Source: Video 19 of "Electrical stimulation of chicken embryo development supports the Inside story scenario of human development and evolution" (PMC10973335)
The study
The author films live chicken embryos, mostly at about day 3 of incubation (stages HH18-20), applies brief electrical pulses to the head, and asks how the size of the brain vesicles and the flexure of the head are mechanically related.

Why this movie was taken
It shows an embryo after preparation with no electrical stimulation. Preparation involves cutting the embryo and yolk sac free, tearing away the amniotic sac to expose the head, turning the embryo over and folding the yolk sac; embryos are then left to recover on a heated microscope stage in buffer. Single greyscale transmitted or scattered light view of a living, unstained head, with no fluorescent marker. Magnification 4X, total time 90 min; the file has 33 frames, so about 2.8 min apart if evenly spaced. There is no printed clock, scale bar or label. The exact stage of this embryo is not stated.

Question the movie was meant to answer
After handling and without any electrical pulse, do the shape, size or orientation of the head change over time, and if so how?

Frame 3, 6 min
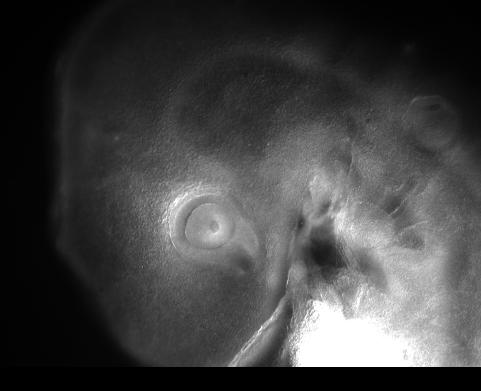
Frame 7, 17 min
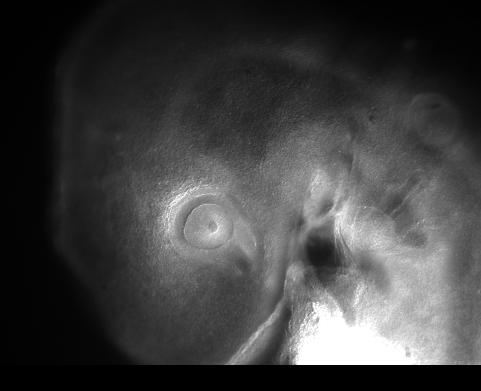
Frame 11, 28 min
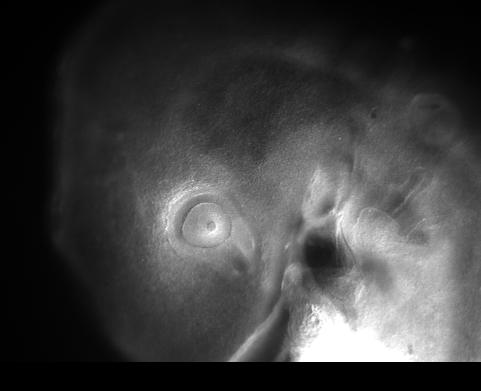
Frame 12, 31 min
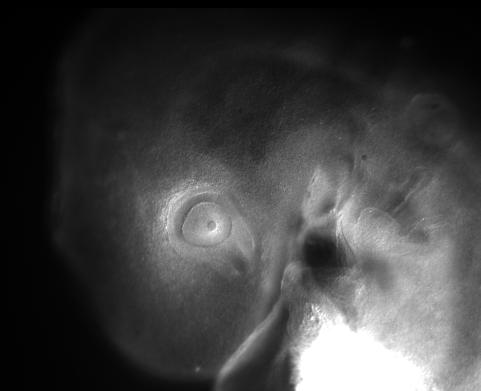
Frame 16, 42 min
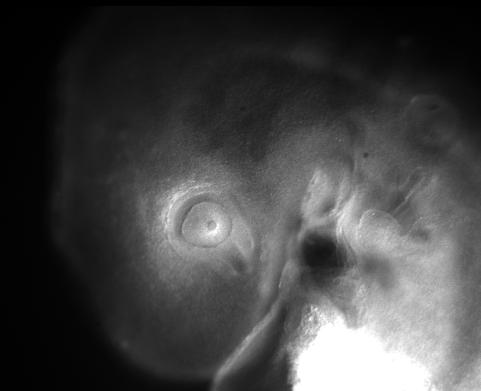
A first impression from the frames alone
The optic cup turns further than the head that carries it. The notes measure nearly 9 degrees of backward turn at the eye but only about 4 to 6 degrees in the rest of the visible head. A rigid head would give one angle throughout. The cup may therefore be shearing or rolling within its mesenchyme and stalk, or the near side of the head may be twisting relative to deeper tissue. Rotation of the eye alone may overstate the change in flexure. I do not know of a description of a young optic cup rotating in its bed as the flexure relaxes. Out-of-plane roll or measuring at different depths could produce part of the difference.

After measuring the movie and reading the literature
Eye turns with surrounding skin, not separately
In one shrinking, backward-rocking chick embryo head the eye turns a few degrees more than distant parts of the head, but the skin beside it turns about as much, so the head appears to deform smoothly and no clear turning of the eye within its bed was found.

The question was whether the young optic cup turns further than the head that carries it while the head rocks backwards after handling. The test that needs depth, a focal stack or a view of both eyes, cannot be run on this single view. Exposure changes at frames 2-3 and the field at 11-12, with no motion jump at the second, so texture can be followed from frame 3 to 33.

The first half of the claim holds in this one embryo. The eye region turns about 7 degrees and the fissure 9.5 to 12, while the upper head turns 2, the snout 3 and the far left 4. The head shrinks by about 7%.

The second half is not supported. Tissue outside the cup on the fissure side turns as much as the fissure, 10.0 against 9.6 degrees; on the other sides it turns 3.6 to 5.1. A field fitted outside the cup and extended inward should leave a surplus at the cup if it rolled in its bed. It leaves -0.6 to -1.2 degrees. Planted slips show that this test reads low by about 1.6 degrees; corrected, the slip is about 0.6 to 1.1 with an error near 0.9. That is compatible with none. It excludes 4 degrees but not one or two.

Some measurements lean the other way. Local rotation in small windows is highest over the cup and falls outward, and the rim exceeds the mean of the four surrounding patches by 0.7 degrees. A smooth gradient explains this as well as a small slip does.

In two other embryos with enough rotation, after bleeding (Video 12, 17 degrees) and as the heart weakens (Video 11, 25 degrees), the cup edge and surrounding skin turn together within about 2 degrees, with no excess at the cup: 0 of 2. Video 18 turns too little to decide. These movies also lack the strong regional gradient, so it may be peculiar to this embryo or to its tilt.

The best reading, inferred, is a head that contracts and bends unevenly and takes the eye along. A rigid three-dimensional turn alone fits poorly; tilt with uniform shrinkage fits better but less well than a free smooth field. What causes the unevenness is untested.

The source paper names contraction with retrograde flexure for this very video and maps rotation and shrinkage in others; I found no comparison of the eye with the rest of the head. The useful remainder is practical: in this embryo a fissure angle overstates how far the whole head has turned.

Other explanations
(1) Rigid 3D turn seen in projection. For: tilt of a curved surface gives apparent rotation that varies across it; the other two informative movies turn almost uniformly. Against: rms 2.77 px with a cubic surface, worse than rotation plus uniform shrinkage (2.02); tilt plus shrinkage gives 1.79 on a slightly larger point set, against 1.35 for the free field. A 3D test proper needs a focal stack, which does not exist here. Sole cause together with uniform shrinkage: about 0.15.
(2) Cup shearing or rolling in its bed. For: fissure 9.5-12 deg; local rotation peak on the cup; calibrated slip 0.6-1.1 deg. Against: that slip is within error of zero, the tissue beside the fissure turns equally, and Videos 11 and 12 show none. About 0.1, and then of a degree or two.
(3) Measuring artefact (different depths, shading-locked edges). The inner lens reads low: 2.8 of a planted 5 deg, 9.2 against 17.1 in Video 12. It would hide rather than create a cup excess, but depth differences cannot be tested. About 0.05 as main cause.
(4) Fissure narrowing mimicking rotation: both edges move the same way, width changes 2.5 deg; minor.

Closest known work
Nearest, opened: PMC10973335 (the source; keyword passages, five figure panels, three supplements). Same: retrograde rotation with shrinkage, named for this video. Differs: no rotation profile across the head and no eye-versus-head comparison. Also opened: PMC6395882, searched for 'rotat', no match; zebrafish optic cup and fissure formed by epithelial flow, a different process. Abstract openings only: PMC4337729 (epithelial flow into zebrafish optic cup), PMC6606025 (chick optic fissure closure), PMC9674774 (nose morphogenesis); none there describes the cup turning in the head. Six searches gave no direct report. Left as new: only the uneven regional rotation in one embryo.

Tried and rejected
Polar correlation around the lens: sectors with shading-locked edges scatter too much to rely on. First tracking in Video 12 lost most points and was replaced by frame-by-frame ring rotation following the lens, which ended at frame 24. Comparison of ring averages as the only slip test: replaced by extrapolation from outside with planted slips, because averages mix in the regional gradient. Outer head contour not used, being a silhouette. A bright speck near the lower head edge sits elsewhere in frame 12 than later and was treated as probable debris, not tested.

